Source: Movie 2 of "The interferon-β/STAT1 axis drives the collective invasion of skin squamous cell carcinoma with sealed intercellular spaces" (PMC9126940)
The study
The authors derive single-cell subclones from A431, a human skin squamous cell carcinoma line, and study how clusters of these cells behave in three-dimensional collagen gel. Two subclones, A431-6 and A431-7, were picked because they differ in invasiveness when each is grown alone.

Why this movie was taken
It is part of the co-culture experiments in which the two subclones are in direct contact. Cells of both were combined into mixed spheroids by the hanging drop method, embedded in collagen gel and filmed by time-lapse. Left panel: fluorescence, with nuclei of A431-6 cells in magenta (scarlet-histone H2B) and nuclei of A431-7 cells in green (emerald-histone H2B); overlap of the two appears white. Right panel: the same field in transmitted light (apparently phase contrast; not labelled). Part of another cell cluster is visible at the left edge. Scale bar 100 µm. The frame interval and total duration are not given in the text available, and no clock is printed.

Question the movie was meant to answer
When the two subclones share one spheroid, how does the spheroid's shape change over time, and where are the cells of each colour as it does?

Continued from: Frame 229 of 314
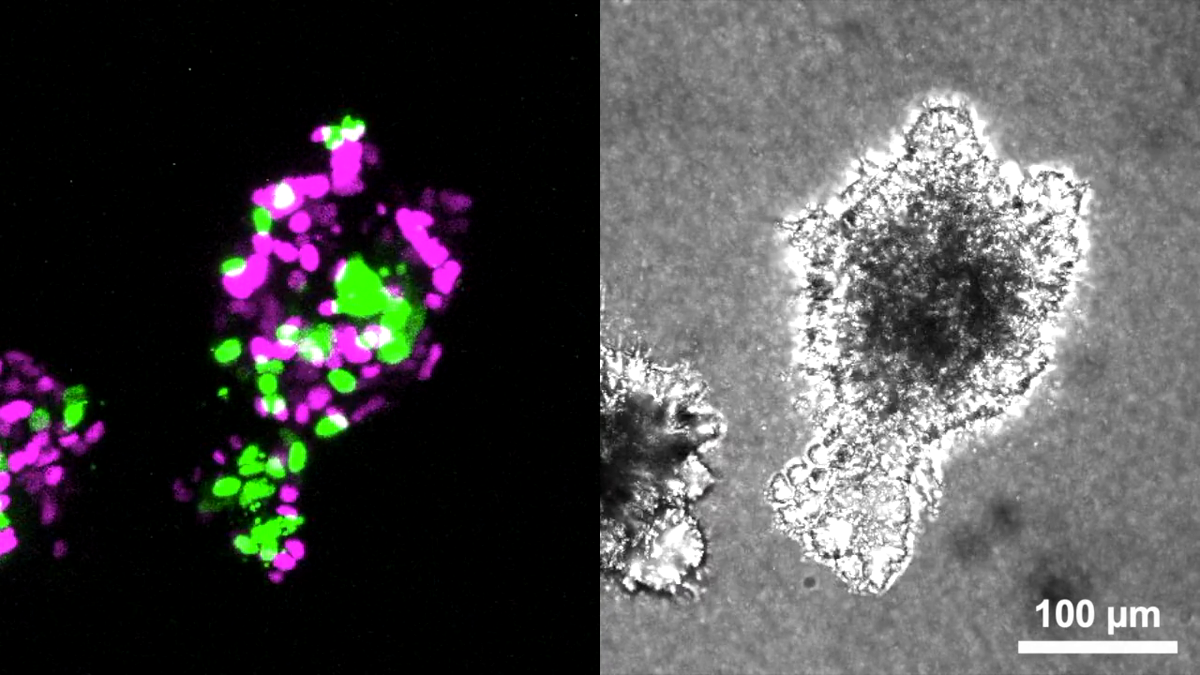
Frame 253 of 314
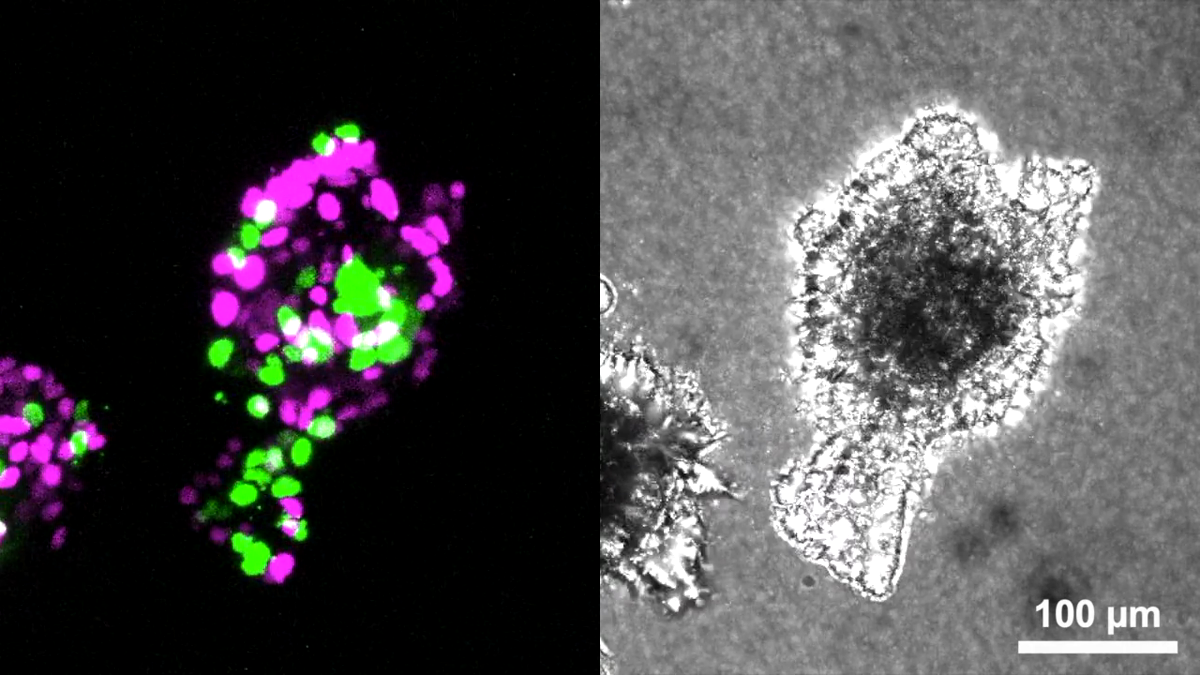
The spheroid is mostly reshaping rather than advancing. The finger tip gains only about 5 µm, but rounded outlines beside the neck flatten and the spiky processes on the opposite side disappear, leaving a smooth, straight margin. Probably the border cells tighten junctions and tension smooths the edge. An A431-6 nucleus stays at the tip with A431-7 nuclei just behind. The neck's A431-7 nuclei hardly move, so my suggestion that the spheroid is still feeding the strand gets no support here.

The bud draws back about 5 µm and broadens, keeping A431-7 nuclei at its front, while A431-6 nuclei behind close up into a nearly continuous arc along the rim. The nearby flank spike retracts. The third lobe instead sharpens into a corner, gaining 5-10 µm, with an A431-6 nucleus at its outer end.

One A431-7 nucleus shifts about 20 µm from near the rim toward the persistent inner clump. This could reflect like-with-like adhesion, but a single nucleus, seen without depth, cannot establish sorting.

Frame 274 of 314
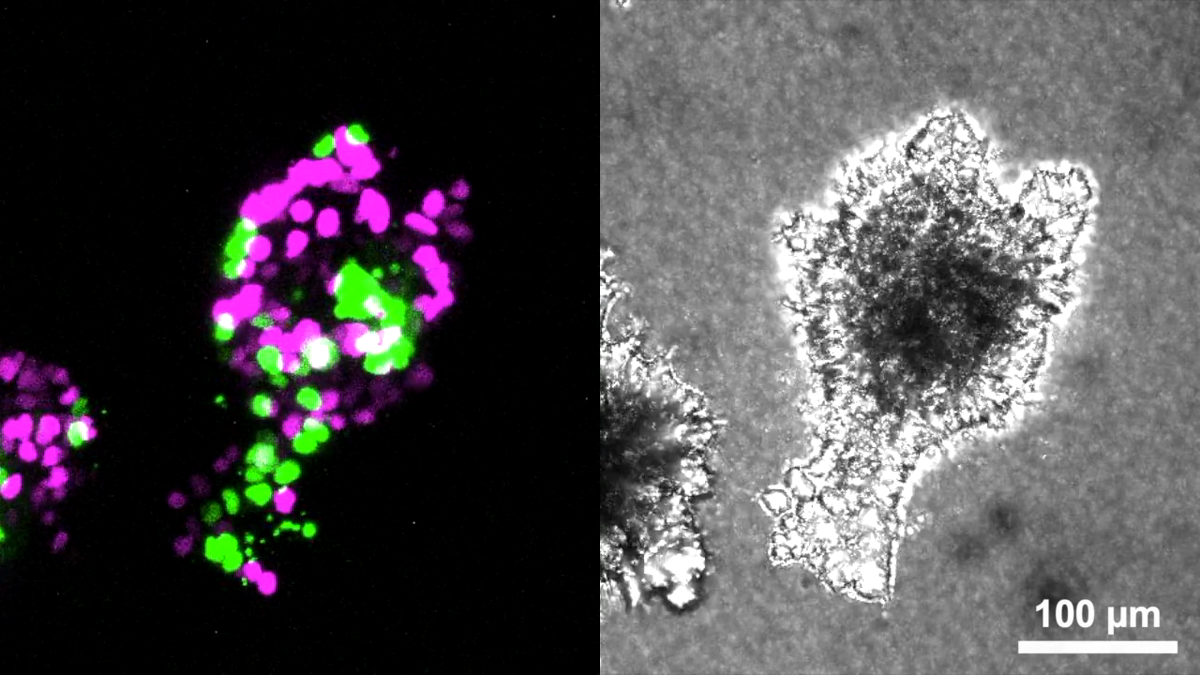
The finger is turning and fanning out more than lengthening. Its pointed tip blunts with only about 5 µm of gain, while its nuclei shift some 15-20 µm toward the neighbouring cluster and that side swells into rounded lobes holding dim A431-6 nuclei. Probably the cells lose grip at the tip and build new adhesions at that corner. A431-6 keeps the extreme tip, where its signal elongates and resolves into two adjoining nuclei; a close group was already visible there before, so overlapping neighbours coming apart is likelier than a new division.

One A431-7 nucleus moves steadily about 25-30 µm from the body to the neck, reviving the idea that the spheroid feeds the strand. Another slides about 20 µm from beside the inner clump toward the neck side, which weakens the case for like-with-like sorting.

On the finger's straight side, A431-7 fragments scatter beside small margin blebs, most consistent with cell death. Some of them overlie an A431-6 nucleus; engulfment is possible, but so is overlap in depth. On the flank, A431-7 nuclei close up along the rim, and a nearby corner pushes out roughly 10 µm. The bud holds its ground, as an A431-6 nucleus rejoins A431-7 near its tip.

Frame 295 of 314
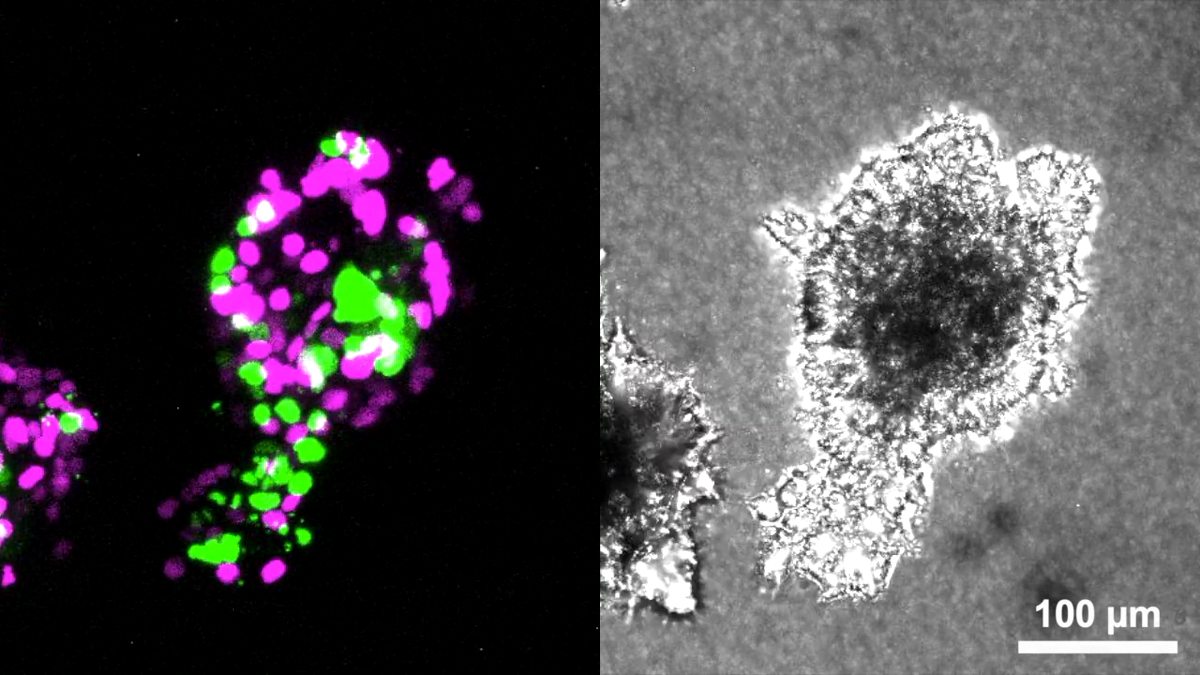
The finger is thickening instead of lengthening. Its tip briefly sends out a thin process, then draws back about 5 µm, while the formerly straight side bulges 15-20 µm outward near the neck, where A431-7 nuclei line the margin. Probably the cells lose grip at the tip and spread sideways. The two adjoining A431-6 nuclei at the tip move nearly 30 µm apart, so both subclones still share a now broader front. A431-7 fragments remain scattered within it.

In the third lobe, an A431-6 nucleus shortens into a bar, becomes two pieces, then a close pair, suggesting mitosis as the lobe rounds off. The bud likewise blunts, its A431-7 nuclei overlapping A431-6.

On the flank, one A431-7 nucleus travels about 15 µm along the rim toward the bud, and the A431-6 arc breaks into separate nuclei. The nearby corner narrows into a knob with no visible nucleus as the margin beside it retracts, so it is probably exploratory. The inner A431-7 clump persists.

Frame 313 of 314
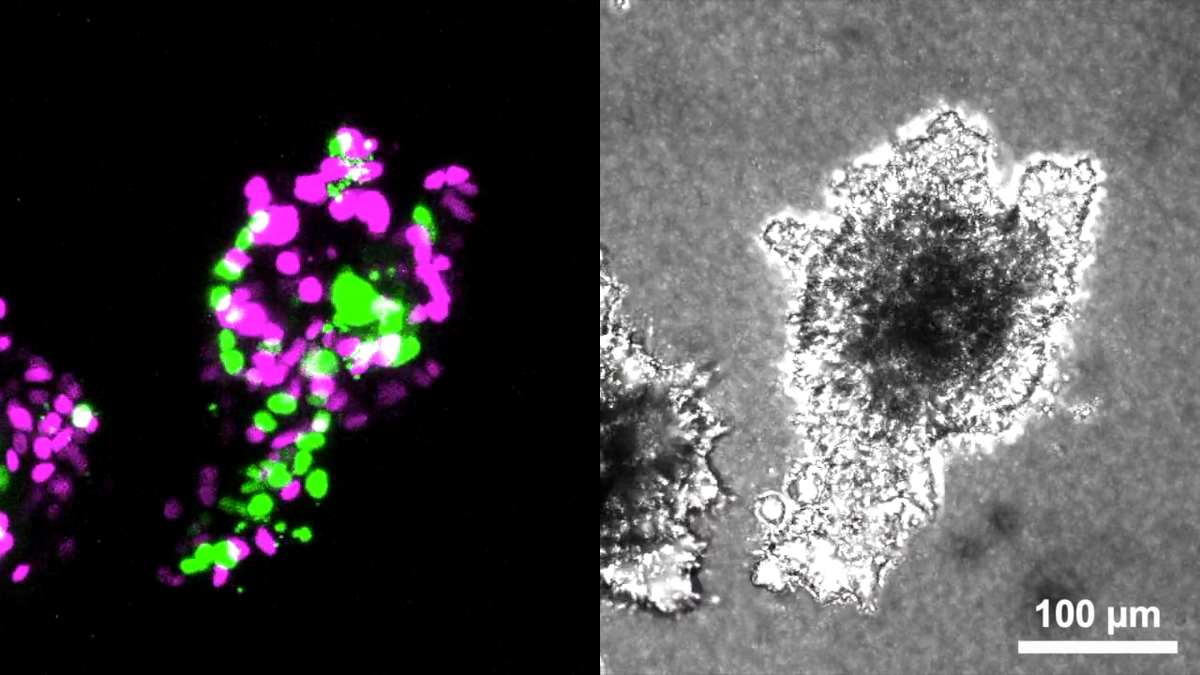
The spheroid ends the movie still reshaping, with a continuous but changing finger. The finger's front sends out a small point, gaining only about 5-10 µm. Behind it, the clumped A431-7 nuclei string out toward the corner facing the neighbouring cluster, while the two A431-6 tip nuclei come closer again and one overlaps the A431-7 group. The front stays mixed, so the earlier separation was not lasting.

Higher on the same side of the finger, a spiky process gives way to a smooth, round body over a dim A431-6 nucleus. A similar round body stood there earlier, so repeated blebbing or loss of grip fits better than rounding for a single division.

Along the flank, an A431-7 nucleus emerges from among A431-6 nuclei and joins others in a chain at the rim, suggesting continued peripheral rearrangement. The third lobe's paired A431-6 nuclei spread apart, supporting a division there, and an A431-7 nucleus appears at the lobe's base, either arriving or coming into focus.

The bud narrows as one of its A431-7 nuclei breaks into fragments scattered among A431-6 nuclei, probably from cell death. The inner A431-7 clump persists: the subclones share the protrusions without full sorting.

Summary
The mixed spheroid is a cohesive collective. Its border cells invade collagen while staying attached to their neighbours, probably through integrin grip, actomyosin pulling and cadherin junctions, none of which is imaged. The collagen texture, however, converges around the spheroid by about 2-3% over the movie, fastest early on. This fits cells pulling on the gel, as other tumour spheroids do (PMC7192581), although passive gel shrinkage is not excluded. The spheroid starts compact (frame 1), with A431-6 nuclei along much of the rim and A431-7 nuclei in an inner clump and the tapered end. Short extension and a pause (frames 13-16) give way to outward growth at both poles by frame 55.

The tapered end becomes a necked finger by frame 145 and lengthens through frames 175-229. From frame 253 it mostly widens, turns and reshapes. The whole field drifts by some 15 µm, so distances are best taken from the inner clump: by that measure the finger ends roughly 90 µm beyond the original margin. The opposite bud advances about 25 µm, loses nearly all of it by frame 133, recovers by frame 175 and ends about 25 µm beyond its start. A third lobe grows from frame 202 and gains perhaps 25-30 µm. Nuclei repeatedly change neighbours. Several probably divide, of both subclones, including at the bud's tip (A431-7 near frame 90, A431-6 near frame 180), in the finger (A431-6, near frame 225) and in the lobe (A431-6, near frame 288). Others fragment. No strand detaches.

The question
The spheroid changes from a compact, tapered oval (frame 1) to an angular body (frame 55), then to one with a long finger, a bud and a lobe (frames 175, 253, 313). A431-7 nuclei form most of the finger, with A431-6 nuclei among them and often at its tip or corners. A431-6 dominates the third lobe and much of the bud, whose tip changes hands (A431-7 at frame 253). The inner A431-7 clump persists.

The movie answers shape and position clearly for this focal plane. It answers leadership only partly: the front is mixed and changeable, and dim nuclei may be out of focus. Without single-subclone controls, it cannot show whether mixing alters invasion.

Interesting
1. The inner A431-7 clump keeps its place within the spheroid while peripheral cells rearrange (frames 1-313). It could be strongly adhesive, jammed or no longer viable. Its persistence is clear; the cause is unknown. Test with cadherin and viability staining, 3D tracking and photoconversion of clump cells.

2. Recognisable nuclear fragments are mainly A431-7, on the flank (around frames 55-94), then in the finger (from frame 226) and the bud (frame 313). Small compact A431-7 objects rise from about 3-6 per frame to 13-15 near frames 286-304, while A431-6 ones do not rise. This could mean A431-7 cells die more often, from competition or invasion stress. Death is likely; selectivity is uncertain, since the two reporters may differ in visibility. Test with a caspase reporter, swapped labels and pure-spheroid controls.

3. The finger's late turn brings one corner toward the neighbouring cluster (frames 274-313). Collagen put under tension and aligned between clusters, or a secreted attractant, could guide it; the gel does converge, but its strain between the clusters could not be read, and chance is equally plausible from one example. Test by imaging collagen fibres, varying cluster spacing and blocking contractility or candidate signals.

